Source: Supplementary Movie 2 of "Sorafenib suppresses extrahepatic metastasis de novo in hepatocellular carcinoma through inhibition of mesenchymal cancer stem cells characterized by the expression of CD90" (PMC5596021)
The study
The authors compare human liver cancer lines that are EpCAM+ (epithelial) or CD90+ (mesenchymal), and test how sorafenib, a multiple-receptor tyrosine kinase inhibitor, acts on each and on communication between them, in culture and in mice.

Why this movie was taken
It is a wound healing assay with both cell types in one chamber. EpCAM+ HuH7 cells are labelled with the lipophilic tracer DiO (green, right) and CD90+ HLF cells with DiD (blue, left); the colours mark cell type, not activity. The cell-free gap between them was left by removing a silicone insert. By its number this is the control (0.1% DMSO vehicle), and Supplementary Movie 3 is the sorafenib counterpart; the supplement's legend numbers the pair inconsistently, so the treatment is not fully certain. Spinning-disk time-lapse, begun just after the medium change, for 72 h at 37 °C; no frame interval, scale or clock given.

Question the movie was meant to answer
How do HuH7 and HLF cells each move over time when cultured facing one another across a gap, without the drug?

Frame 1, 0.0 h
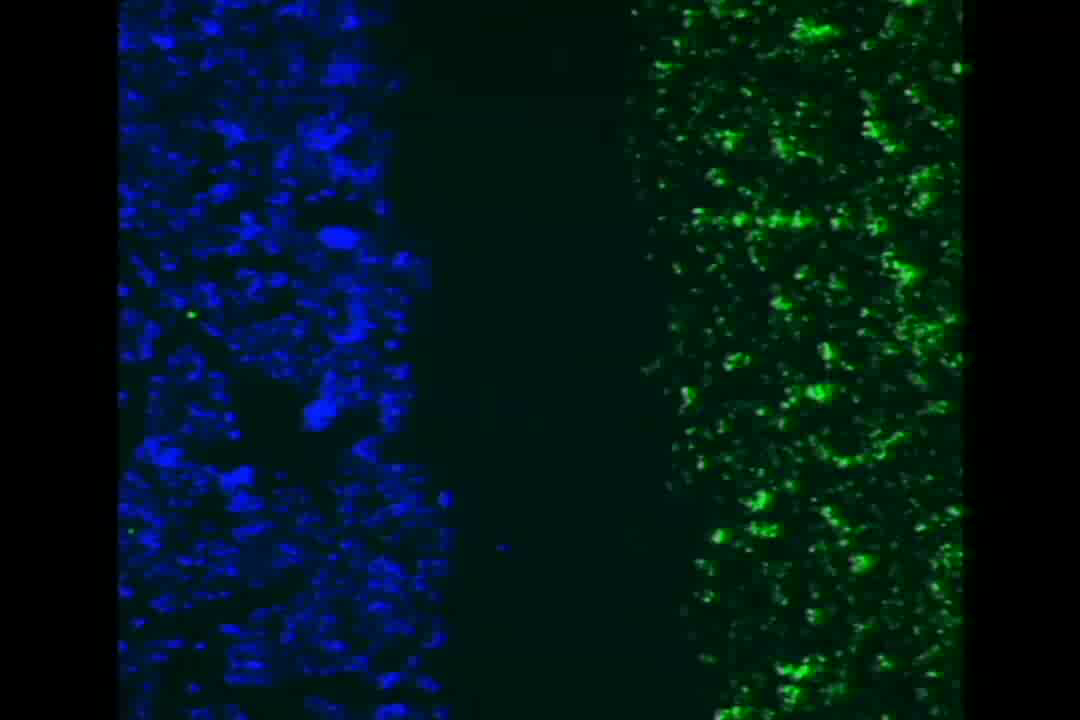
Two human liver cancer populations face each other across bare substrate, each about to respond to having a free edge. HuH7 cells are epithelial and EpCAM+; such cells usually hold together through cadherin junctions and advance as a sheet. HLF cells are mesenchymal and CD90+; cells of this kind typically have weaker junctions, polarise individually and crawl by actin-driven protrusion and turnover of adhesions. Lifting out an insert leaves space without the cell damage of a scratch, so migration should begin mainly because edge cells have lost neighbours on one side. Signals secreted by either line could also affect the other across the shared medium. Over 72 h, division can push the fronts forward too, so closure will not measure motility alone.

At this start, neither population has colonised the gap: both margins still broadly follow the insert's walls, and only an isolated DiD speck lies between them, perhaps a stray cell or debris. The HLF layer is not fully confluent, with a bare patch just behind its front, so its cells have room to move inward as well as forward. DiO and DiD sit in membranes and are probably partly internalised, giving patchy, punctate signal; thin protrusions and weakly labelled cells may therefore be missed. A rare DiO spot among the HLF cells is more likely carry-over than migration this early.

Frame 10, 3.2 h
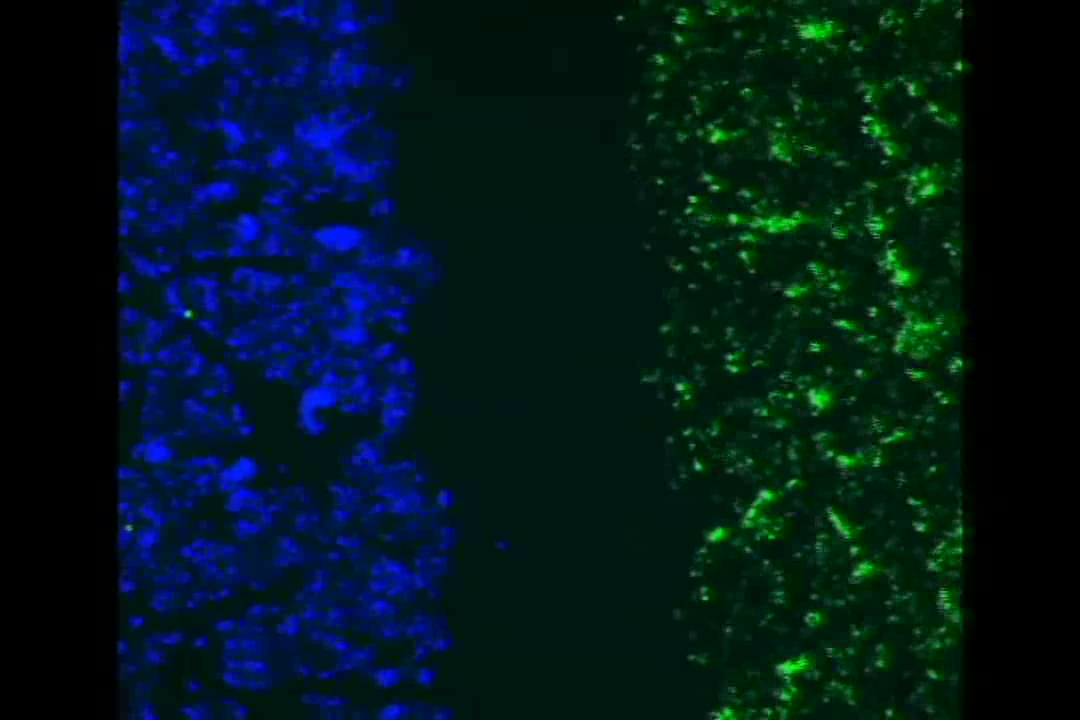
Neither population has begun clear invasion: their cells are rearranging locally, but neither front has moved far enough to narrow the gap appreciably. HLF cells bulge forward slightly at a few points along their margin, a change close to the limit of what the patchy DiD can resolve. Behind it, a bright HLF cell or cluster bordering the bare patch looks compact in the first image and hooked from the second one on, then largely holds that shape. The first image is coarsely encoded, so the hook was probably there from the start and is not evidence of fast remodelling. The patch stays open, so having free space has not yet been enough to draw cells in quickly.

HuH7 puncta shift and regroup inside the sheet while its edge stays nearly in place. This could be small cell movements or DiO traffic through endosomes, which the dye cannot separate. In other cultures, edge cells need hours to polarise and build new adhesions, possibly the case here. The DiD speck in the gap stays put, favouring debris or a non-motile cell.

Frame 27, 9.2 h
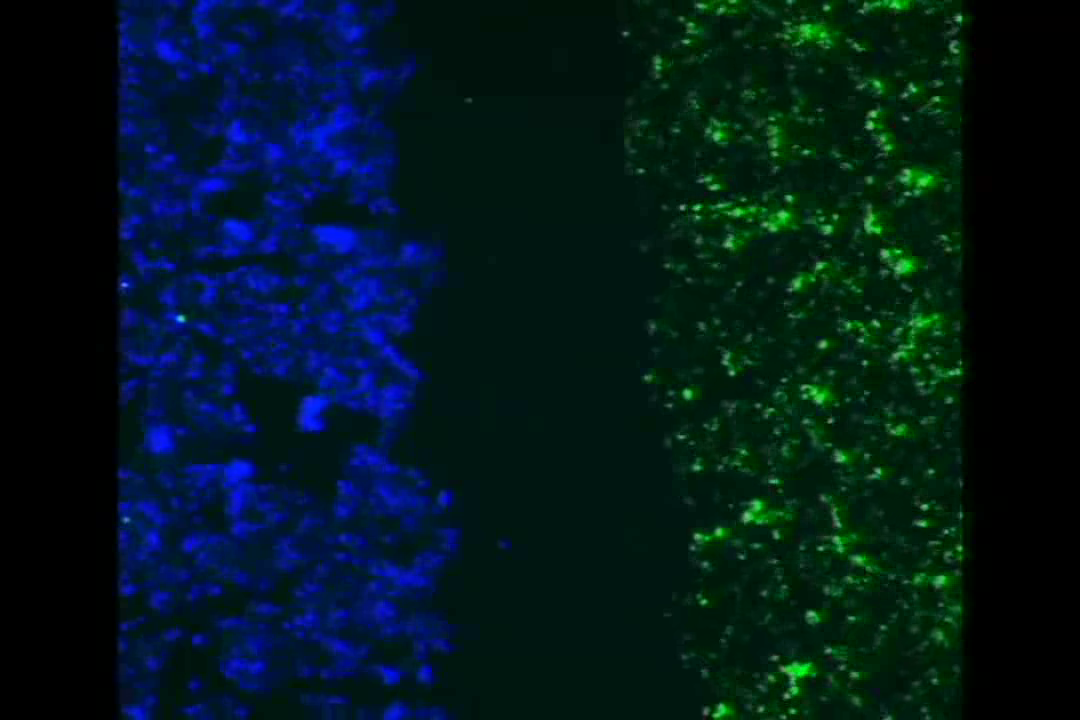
HLF cells are still reorganising more than invading: their front has barely advanced after nine hours, but cells along it are changing shape. Beside the bare patch, DiD signal gradually draws out into a slanted streak reaching the margin, clear from about 7 h. This probably marks a cell or row of cells elongating toward free space, an early sign of polarity. The hooked HLF cell shortens into a compact block, so its earlier spreading did not become travel, and the patch remains open.

HuH7 cells may have begun a slight forward creep, with faint DiO puncta a little further out along parts of the edge. The shift is small and spread along the margin, as expected if junctions keep neighbours together, though dye traffic could contribute.

The DiO spot within the HLF layer drifts only slightly and now also carries DiD signal. An HLF cell may have taken up HuH7 debris, or the two may simply overlap; it is not evidence of HuH7 invasion.

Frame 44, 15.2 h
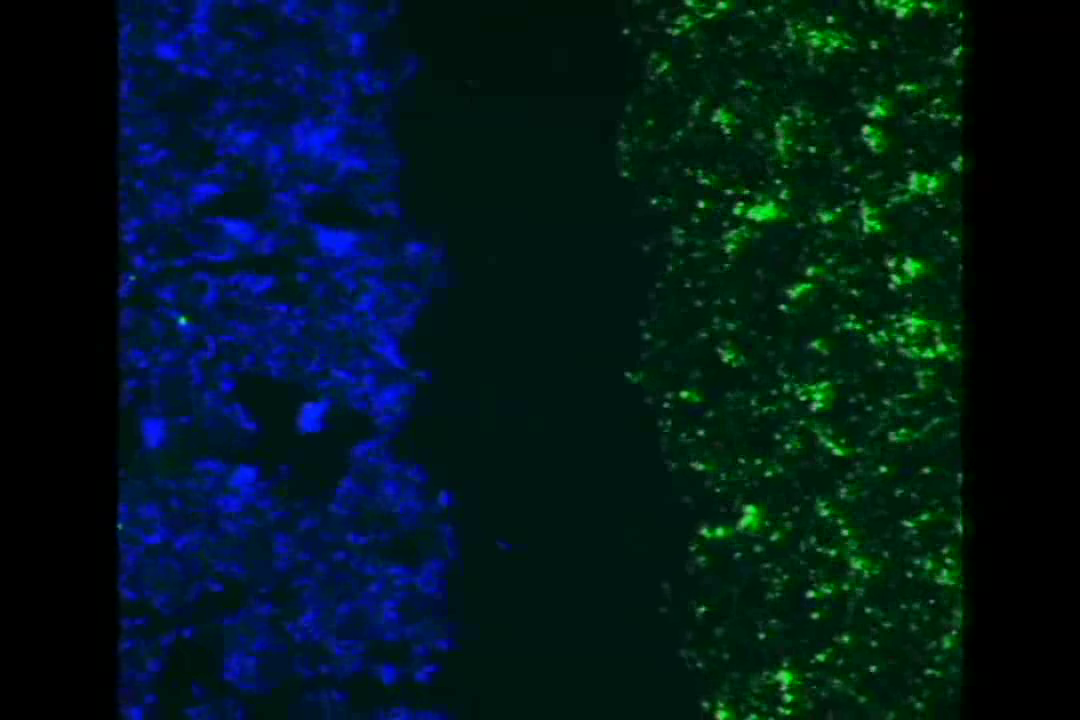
Both populations are now creeping into the gap at a similar slow pace. HuH7 cells advance as a connected edge, by roughly 2% of the starting gap in six hours: DiO puncta lie slightly further out along much of the margin, most clearly at its upper bulge and in one small projection near the middle. No cell separates from the sheet, consistent with leading cells pulling on attached neighbours, although division may add some push. Inside the sheet, an extended row of puncta condenses into a tighter cluster, through cell rearrangement or dye traffic.

HLF cells move their margin almost as far, by about 1.5% of the gap, with the largest share along its upper part. The slanted streak at the margin shortens and thickens after about 13 h, so that elongation has not become escape into the gap. At the outer rim of the bare patch, DiD signal below draws out toward the cells above, probably protrusions reaching into the opening, and the patch narrows by about a tenth without yet being occupied. Mesenchymal identity has therefore not given HLF cells a visible early lead, though thin, poorly labelled protrusions could be missed.

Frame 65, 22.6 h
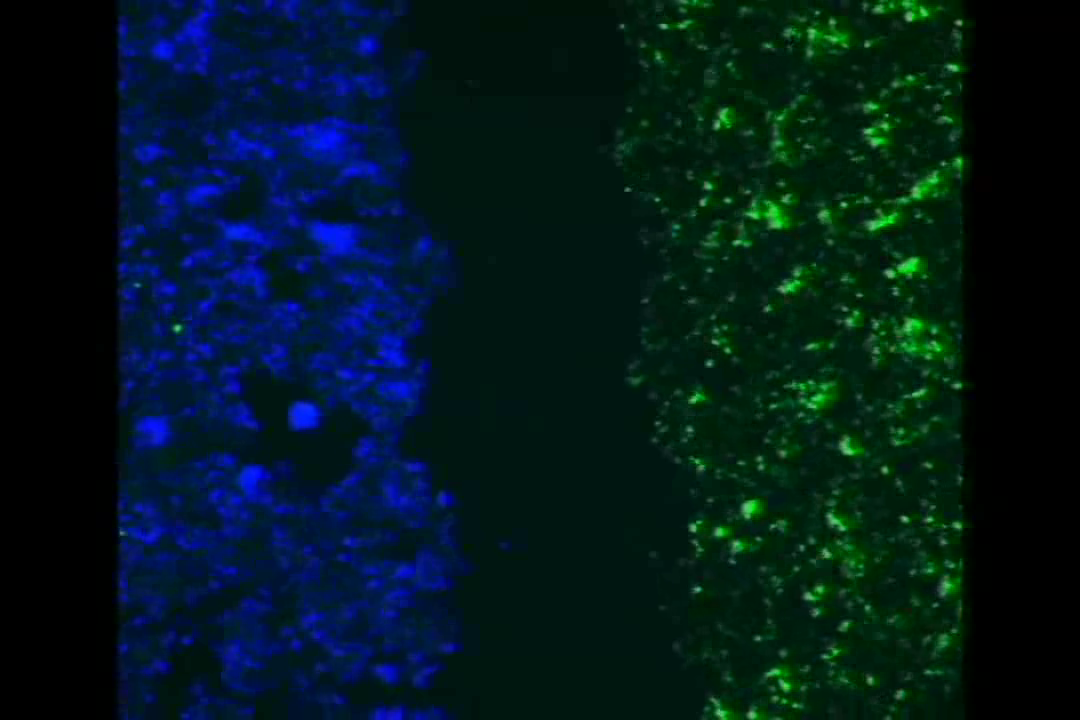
Both fronts remain slow after almost a day: HLF cells fill out their ragged margin more than they invade. Beside the bare patch, the slanted DiD streak shortens into a blunt block as neighbouring signal fills in the edge; lower down, faint DiD reaches slightly further out. HuH7 cells gain little and remain connected, so their creep has not accelerated. Deep in their sheet, DiO puncta form slanted streaks from about 17–19 h, suggesting cells elongating or aligning.

The compact HLF cell or cluster at the patch becomes round by about 20 h and stays so through 22.6 h. It has probably lost adhesion; mitotic rounding is possible, but no daughters appear, and death cannot be excluded. A small opening also appears further up the HLF layer from about 19 h, probably because cells parted or retracted. Their layer is therefore loosening locally as well as spreading.

The DiO spot among HLF cells loses most of its DiD overlap, weakening the earlier suggestion of uptake.

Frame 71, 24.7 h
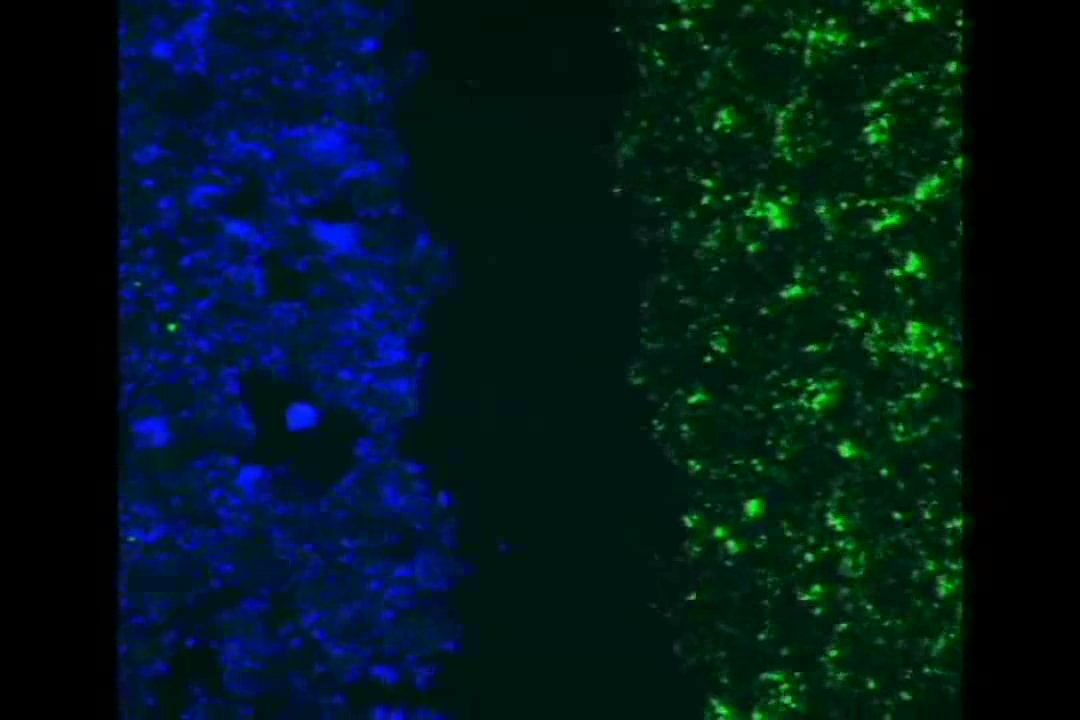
Neither population makes a clear net advance over these two hours, so free space alone is still not driving rapid closure. HuH7 cells keep a connected edge, and HLF cells hold their ragged front without sending separate cells into the gap.

The rounded HLF cell or cluster remains in the bare patch with no visible daughters, now almost five hours after rounding. Mitotic rounding usually lasts about an hour in human cells, so normal division looks less likely. Poor adhesion, mitotic arrest or early death remain possible, though it has not visibly fragmented. Neighbouring HLF cells have not closed the patch, and the smaller opening above also persists.

The DiO spot in the HLF layer shifts slightly away from the gap, probably carried by local cell movement. Deep in the HuH7 sheet, the slanted DiO streaks look shorter and more broken at the end, so the suggested cell alignment may be only temporary; dye redistribution could also explain this.

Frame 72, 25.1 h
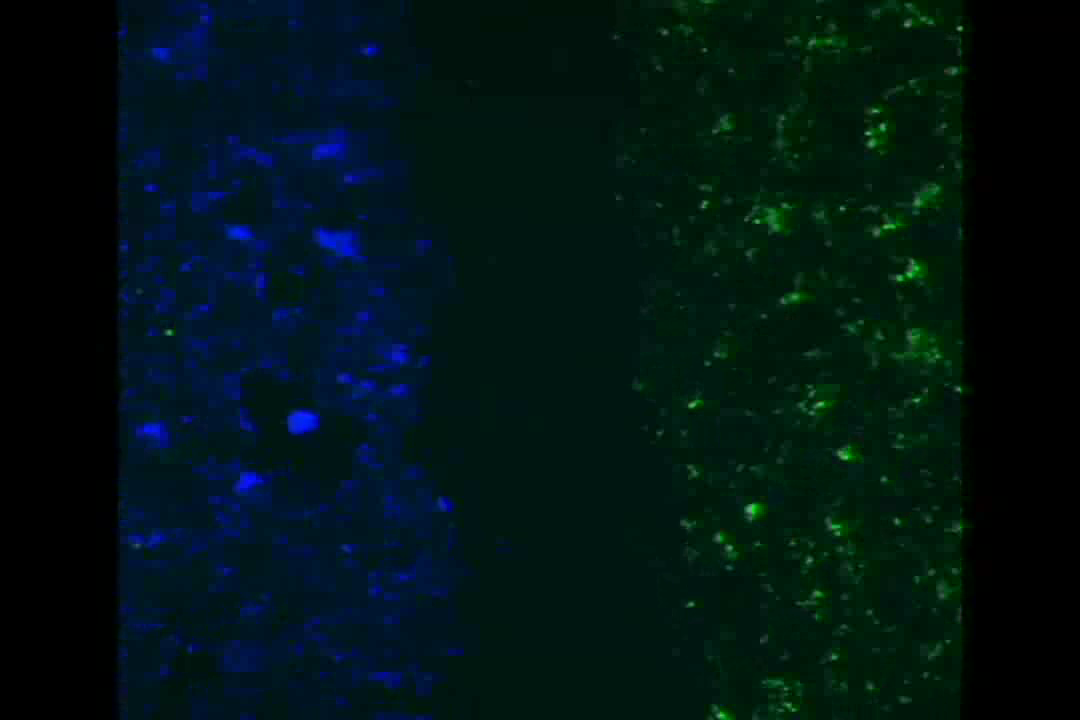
Neither population visibly changes its behaviour in this short interval: HLF and HuH7 cells hold their fronts, and no cell enters the gap. DiO and DiD signals weaken together across both layers in under half an hour, which points to a change in focus or illumination rather than dye loss, death or retraction of cells. Weakly labelled HLF cells at the margin are now hard to see, so their apparent thinning is not evidence that the front has withdrawn.

The rounded HLF cell or cluster remains compact in the open patch, still without visible daughters or fragments, so it remains unresolved between poor adhesion, mitotic arrest and early death. It shifts by the same small amount and in the same direction as landmarks in the HuH7 sheet, in a single step along the gap, as expected if the chamber or stage was displaced; this is not crawling. The field was steady before this step, so the slow movement of the DiO spot among HLF cells away from the gap was real local movement.

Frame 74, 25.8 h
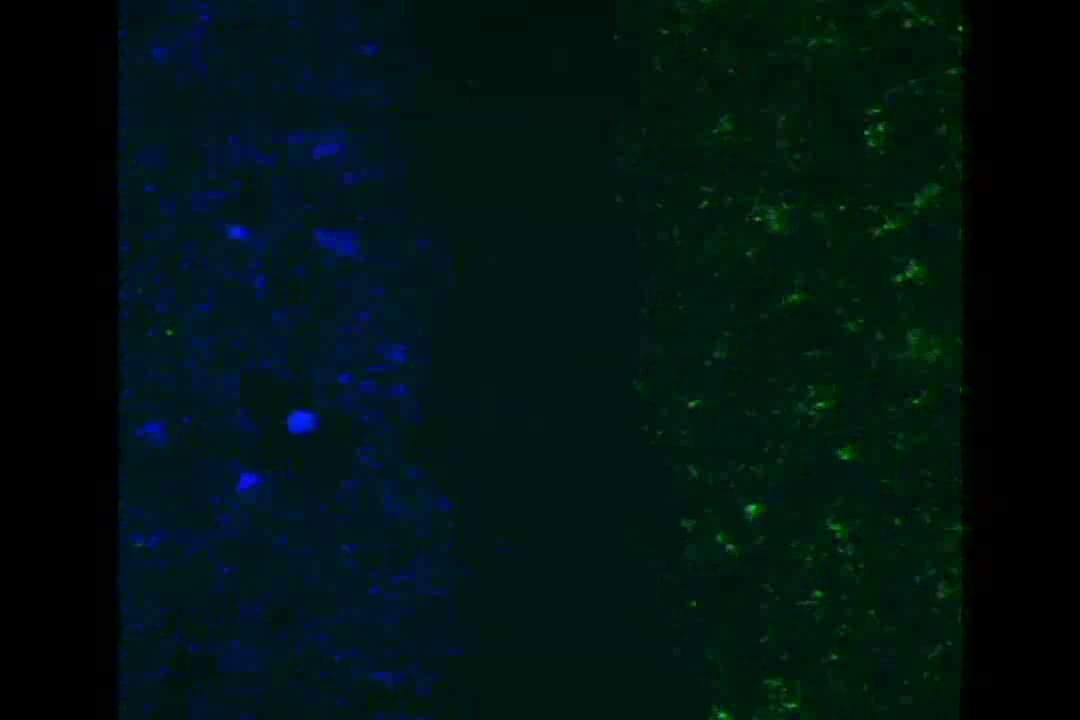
HuH7 and HLF cells show no resolvable migration in these 40 minutes: both fronts hold and no cell crosses into the gap. That fits the slow movement so far, and an interval this short says little about either line's motility.

DiO and DiD keep fading together, while surviving landmarks stay in place, so this is not evidence of cell loss or retraction. The rounded HLF cell or cluster fades much less than most DiD-labelled neighbours. A rounded cell usually stands taller than spread cells, so a focal plane drifting up from the substrate could keep it sharp while the flat layers dim. This modestly favours focus drift over a uniform loss of signal and suits a poorly attached cell, although very strong or saturated DiD could also explain it. It is still compact, without visible daughters or fragments, almost six hours after rounding, and no neighbour visibly fills the surrounding patch.

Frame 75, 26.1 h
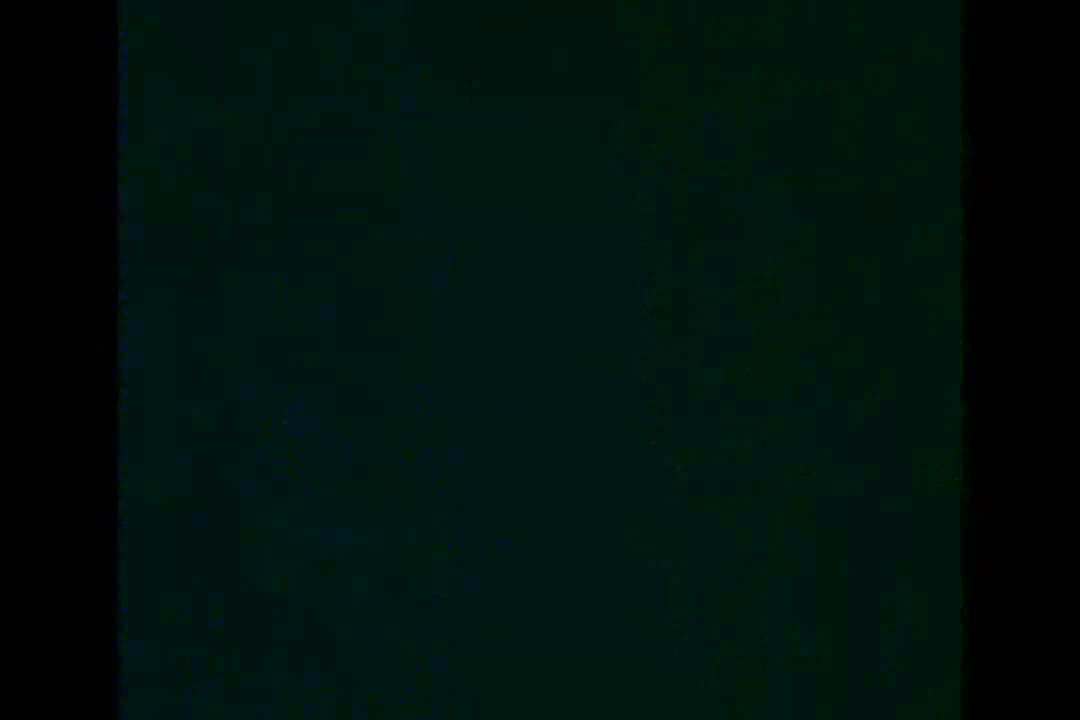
The behaviour of HuH7 and HLF cells cannot be read at this time point, because DiO and DiD signals vanish almost completely from both layers within about 20 minutes. Two different dyes in two separate populations would not be lost together this fast through migration, division or death. The sister culture goes dark at nearly the same frame, after the same sideways jump of its field, so a fault or disturbance shared by the whole recording, in focus or illumination, is almost certain. Faint blocky residue still marks the two territories, but it may simply be carried over from the preceding image, so it cannot tell whether cells are still attached.

The rounded HLF cell or cluster also disappears, which should not be read as its death or detachment. Its late loss, after its flatter neighbours dimmed, would suit a focal plane drifting past even a tall cell, since a spinning disk rejects out-of-focus light. A sudden loss of illumination would look similar, however, so the earlier support for focus drift, and for a tall, poorly attached cell, remains weak.

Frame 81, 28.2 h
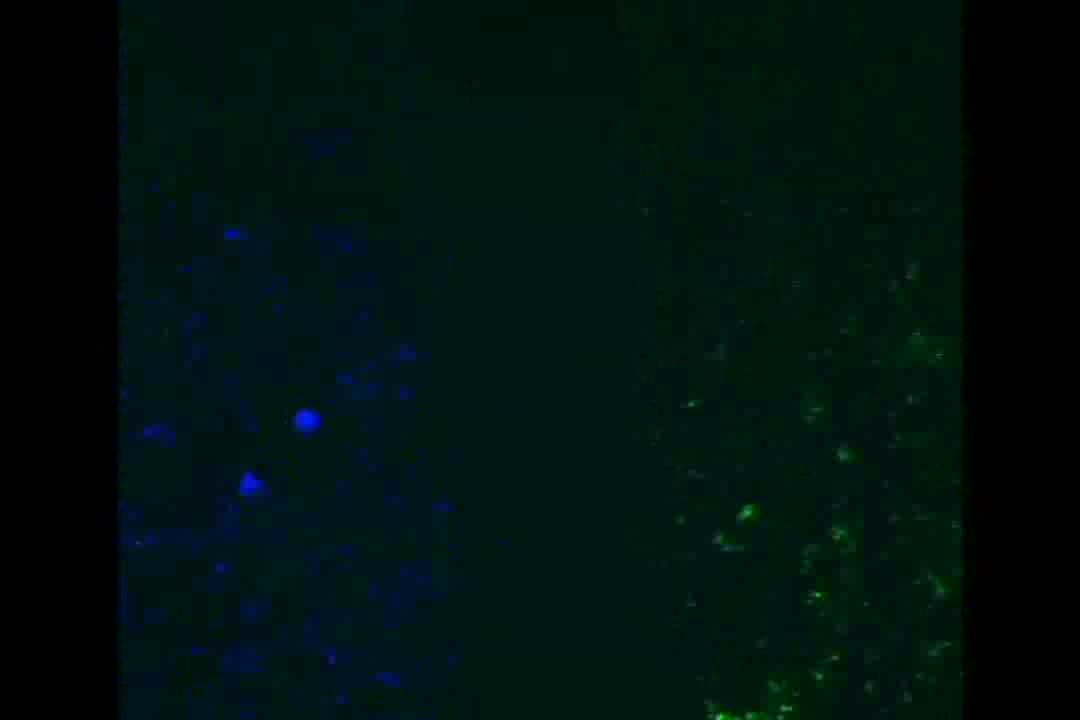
HuH7 and HLF cells have stayed in place through the blackout: DiO and DiD return together by 28.2 h, in their separate territories and with the gap still clear. Cells could not regain two independent dyes within about 20 minutes, so this confirms that the loss was an imaging failure, not death or detachment. Signal remains weak in the upper part of both layers, as uneven refocusing or incomplete image recovery would produce, so the fronts cannot be compared fairly with those at 24–25 h. No rapid invasion occurred meanwhile, but a small advance could be hidden.

A round, bright HLF cell or cluster reappears near its former place, probably the same one. If so, it has stayed rounded for about eight hours, making normal mitosis less likely still, while its intact outline gives no sign of fragmentation. The compact, more angular DiD body nearby is not a newborn daughter: a bright HLF cell or cluster has bordered the patch at that place since the start. It stands out now because only the brightest or tallest cells have come back into view.

